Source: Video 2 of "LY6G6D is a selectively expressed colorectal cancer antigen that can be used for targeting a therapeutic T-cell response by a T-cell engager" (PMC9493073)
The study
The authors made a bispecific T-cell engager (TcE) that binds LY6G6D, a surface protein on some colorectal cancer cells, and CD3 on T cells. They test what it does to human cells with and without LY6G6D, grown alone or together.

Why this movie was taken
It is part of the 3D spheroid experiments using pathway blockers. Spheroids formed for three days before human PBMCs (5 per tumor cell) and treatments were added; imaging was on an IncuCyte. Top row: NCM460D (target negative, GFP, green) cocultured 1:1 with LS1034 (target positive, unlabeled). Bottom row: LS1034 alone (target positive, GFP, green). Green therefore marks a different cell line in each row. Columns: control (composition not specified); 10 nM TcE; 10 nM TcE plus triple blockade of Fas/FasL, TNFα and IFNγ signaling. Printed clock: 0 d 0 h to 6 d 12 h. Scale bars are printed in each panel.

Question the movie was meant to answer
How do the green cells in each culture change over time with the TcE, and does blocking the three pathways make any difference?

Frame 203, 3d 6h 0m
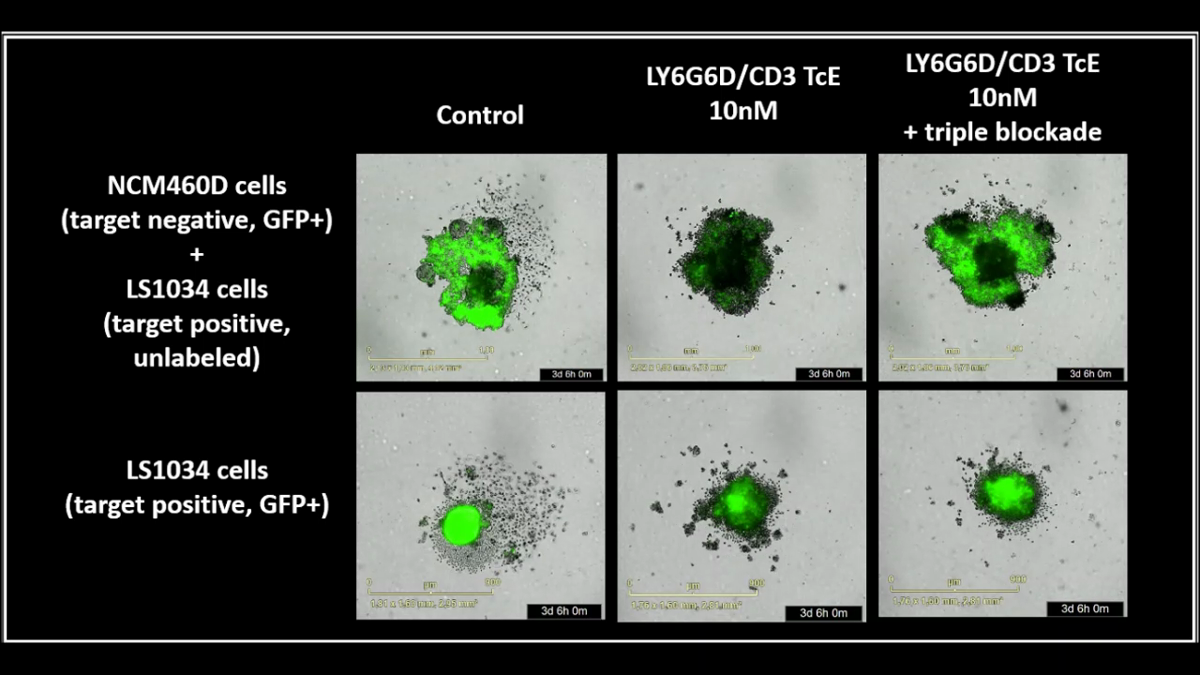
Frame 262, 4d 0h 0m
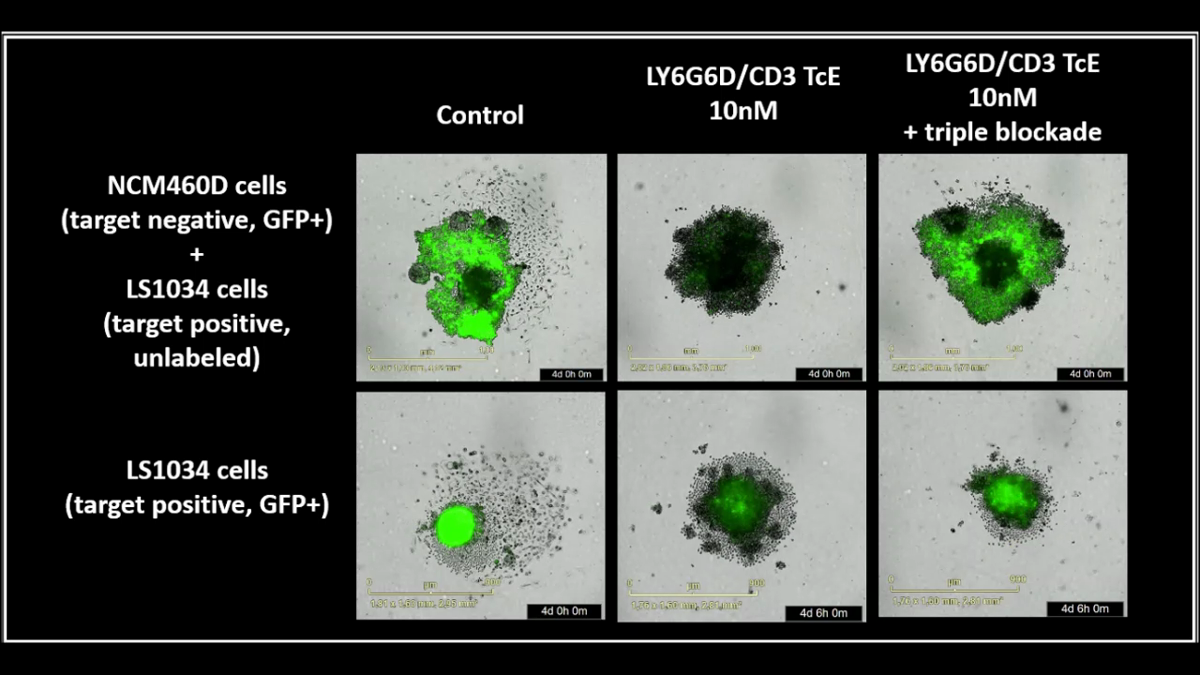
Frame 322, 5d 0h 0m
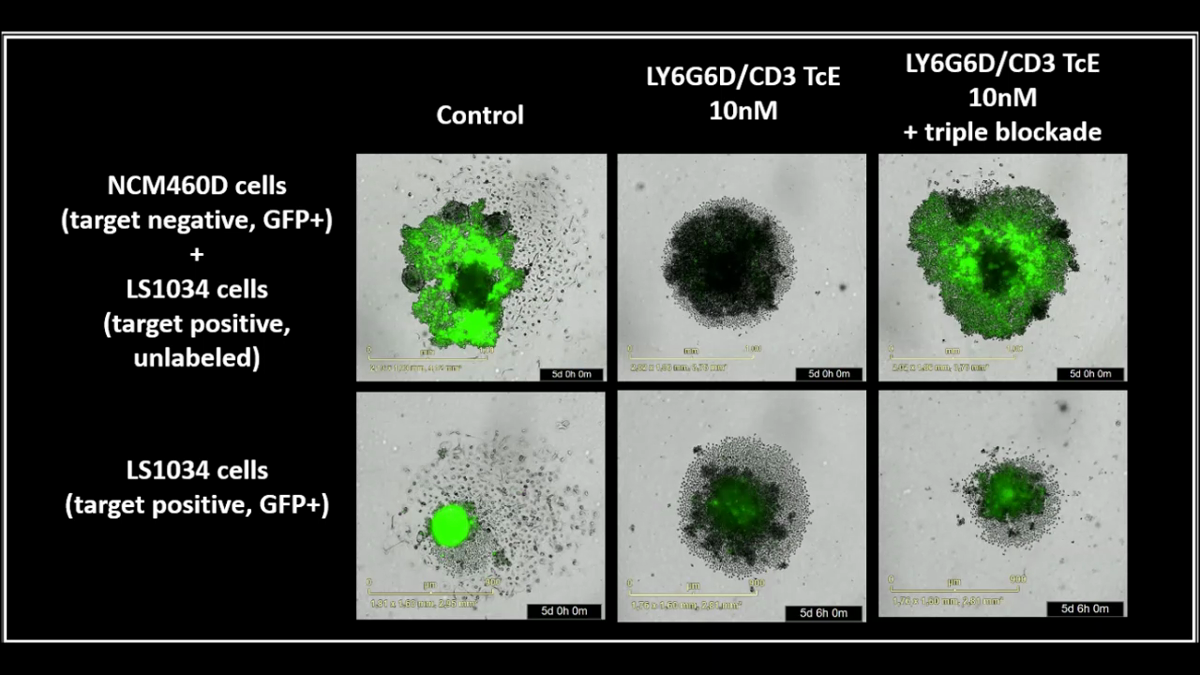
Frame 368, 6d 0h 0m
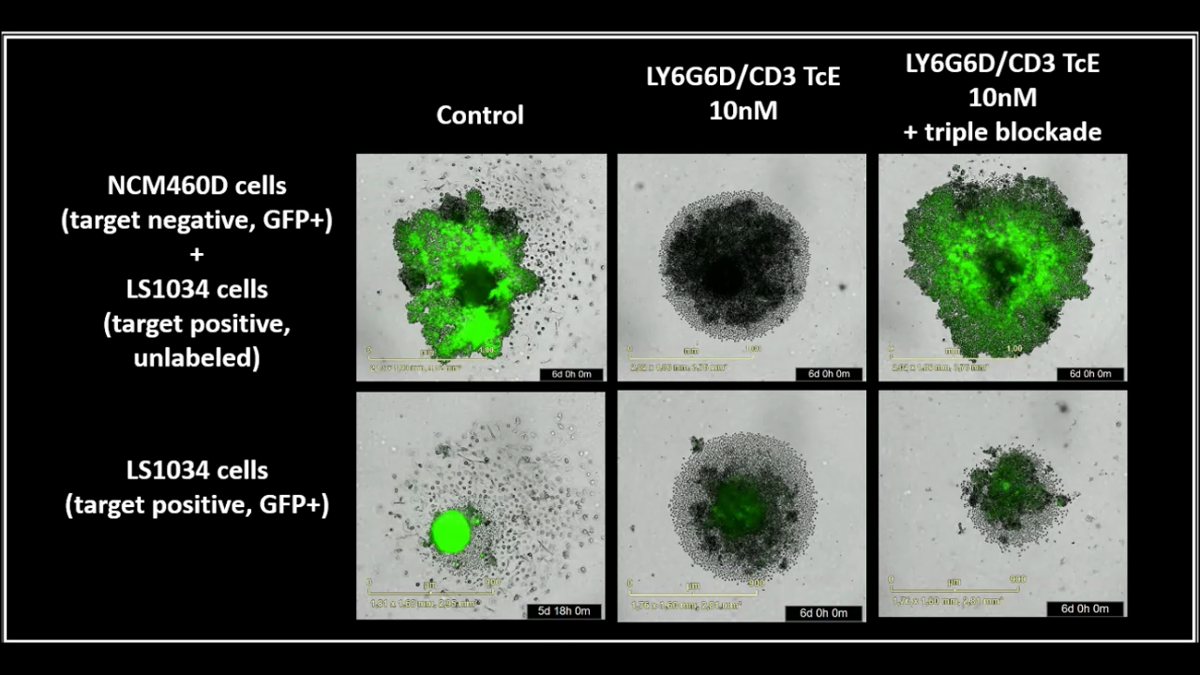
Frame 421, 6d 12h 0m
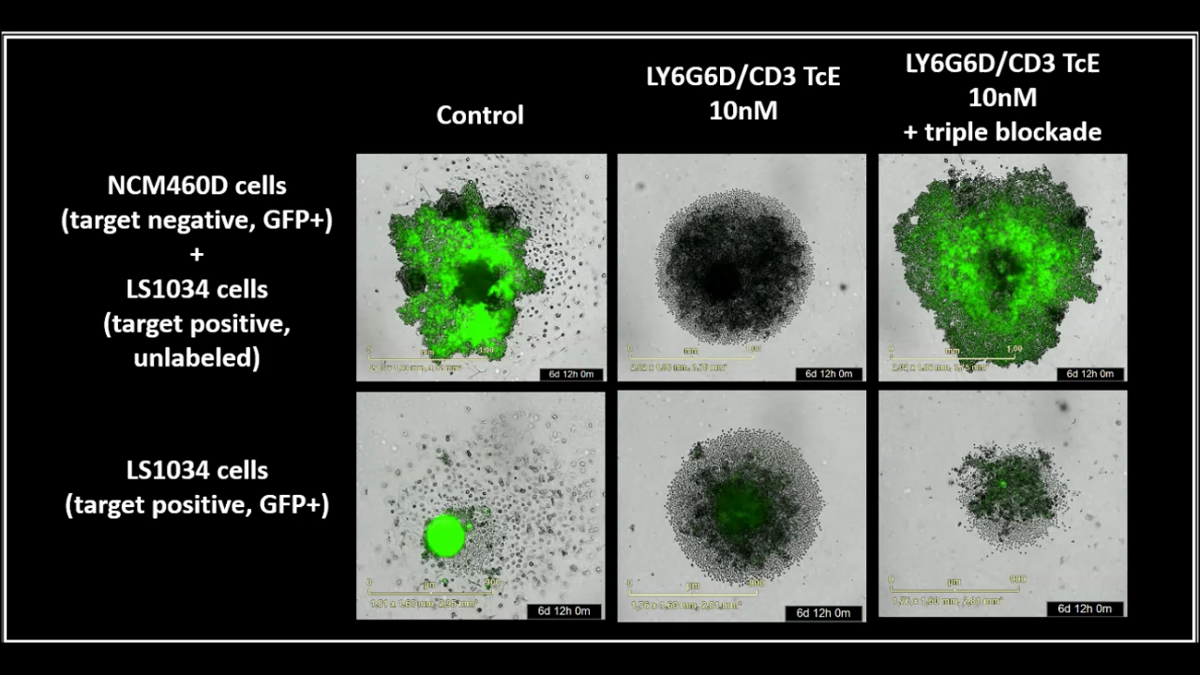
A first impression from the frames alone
Blockade changes how the target spheroid ends: it falls apart into loose clumps instead of dimming in place. Seen: under blockade the core stays bright longer, then between about 5 d 18 h and 6 d 12 h breaks into separate weakly fluorescent clumps with gaps and one bright remnant, and ends with less visible GFP than TcE alone. With TcE alone the core dims but stays coherent under a wide immune-cell carpet. The notes record the catch-up, but the different mode of disassembly is unexplained. Known: IFNγ and TNFα raise adhesion molecules such as ICAM-1 in many epithelial tumors. Inference: without them, dying tumor and T cells may hold together less well, or in the unblocked well IFNγ may leave a resistant or growth-arrested core. Well disturbance is a plain alternative.

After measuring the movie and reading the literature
Blocked signals: one dying tumor ball crumbles open
In the one well shown, blocking three T-cell signals delayed the targeted tumor ball's loss of glow and it then crumbled into see-through clumps, whereas in the one unblocked well it dimmed and spread its glow around a core that stayed dense and opaque.

No test of cause can be run here: one well per arm, no T-cell label, no death dye, no single blocks on LS1034 alone. What can be settled is whether the two wells end differently, and they do: the targeted core opens in 1 of 1 blocked wells, 0 of 1 TcE-alone wells and 0 of 1 controls.

Each 6 h scan fills about 15 frames. With TcE alone, GFP halves near 5 d and slows to 37%. With blockade it holds past three and a half days, then drops to 21%, crossing near 5 d 18 h to 6 d. No transmitted light passes the TcE-alone core after 3 d 18 h, while the blocked core opens scan by scan from 0.02 to 0.56 and loses its opaque center by 6 d. The change is gradual, debris stays put and focus holds, so a knock is unlikely.

Some measurements cut the other way. GFP spreads equally in both wells, so 'dims in place' is wrong. Component counts do not separate them. At matched GFP loss the gap is small, and TcE alone never reached the GFP level at which the blocked well opened most, so a later opening there is not excluded.

Immune-cell area is about twice as large in TcE alone and might hide a broken core. At matched area, though, the open fractions are 0.00 and 0.56, and the blocked core opens while its own immune-cell area grows. Local piling remains possible.

In cocultures, the dark LS1034 body lightens in 1 of 1 blocked wells and stays dark in 2 of 2 unblocked wells, but it never opens, and opaque area shrinks in unblocked cocultures too. This is weak support.

I lean, at about 45%, to a treatment effect on how this spheroid is held together. Adhesion through ICAM-1 is possible but untested, and whether the residual core is alive is unknown.

The paper uses the movie for one point, that direct killing survives blockade; Figure 6F gives only day-7 green. Figure 5 and Supplemental Figure 6 add no blocked LS1034 spheroid. The nearest paper, on CD3xHER2, also finds target killing unaffected by IFNγ/TNFα neutralization; another finds less destruction after IFNγ block at 48 h. Only the late mode of disassembly is left as new, in one well: a lead to replicate.

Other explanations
1. Optical cover (25%): immune cells piled on the TcE-alone core hide gaps. FOR: about twice the immune-cell area; diffuse green; equal GFP spread in both arms, as if both cores had broken. AGAINST: carpet is see-through; matched-area comparison. Local piling is not excluded, and the needed test (T-cell label, depth sections) cannot be run.

2. Well-to-well variation (25%): FOR: n = 1 per arm. AGAINST: only the indirect coculture trend, which is confounded. Needed test, replicates, cannot be run.

3. Handling, movement or focus (under 5%): AGAINST: change over five or more scans; background debris in the blocked well registers within about 1 px, correlation 0.79-0.95; sharpness does not fall.

4. Live resistant or arrested core left in TcE alone (not assessable; perhaps a contributor): FOR: 37% GFP left and slowing loss. Opaque GFP does not show viability.

5. Later stage of one common path: partly against, since the blocked well starts later yet ends more open; but the wells were never compared at GFP below 37%, a level TcE alone did not reach. Not excluded if the unblocked core would open later.

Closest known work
NEAREST: PMC11967296 (opened, passages): CD3xHER2; neutralizing IFNγ and/or TNFα spared HER2-negative but not HER2-positive tumoroids. Same: target killing survives blockade. What is left as new: only the late mode of disassembly (open, crumbling core against opaque core) and the later-then-steeper loss, in 1 well.
PMC6417026 (opened, passages): HT29 spheroids; IFNγ blockade reduced destruction, apoptosis and infiltration at 48 h. Matches the early delay; opposite direction to the late break-up.
PMC8771540 (opened, passages): CEA-CD3 colon spheroids; bystander killing needed IFNγ, not FasL.
PMC5570333 (opened, passages): engager-driven cytokines raise ICAM-1 and Fas on bystander cells.
PMC6143661 (opened, passages): ICAM-1/LFA-1-dependent T-cell clusters.
PMC9463134 (opened) and PMC7811529 (opened, passages): IFNγ raises ICAM-1 and CAR T killing.
PMC5951939 (opened, passages): T cells destroy colon spheroids; no blockade comparison of break-up in the passages read.

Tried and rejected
Connected-component counts of green: do not separate the wells. Hole fraction after closing: goes negative, unusable. GFP spread as a sign of break-up: equal in both arms, so dropped as support. Coculture opaque area as a repeat: threshold-dependent and also falls in unblocked wells, replaced by a tracked body. Raw pixel change: only shows scan updates. Registration of strips in the other wells: unreliable where cells enter, so only the blocked well's debris was used. Abrupt handling event: rejected. Searches in checks gave nothing relevant.

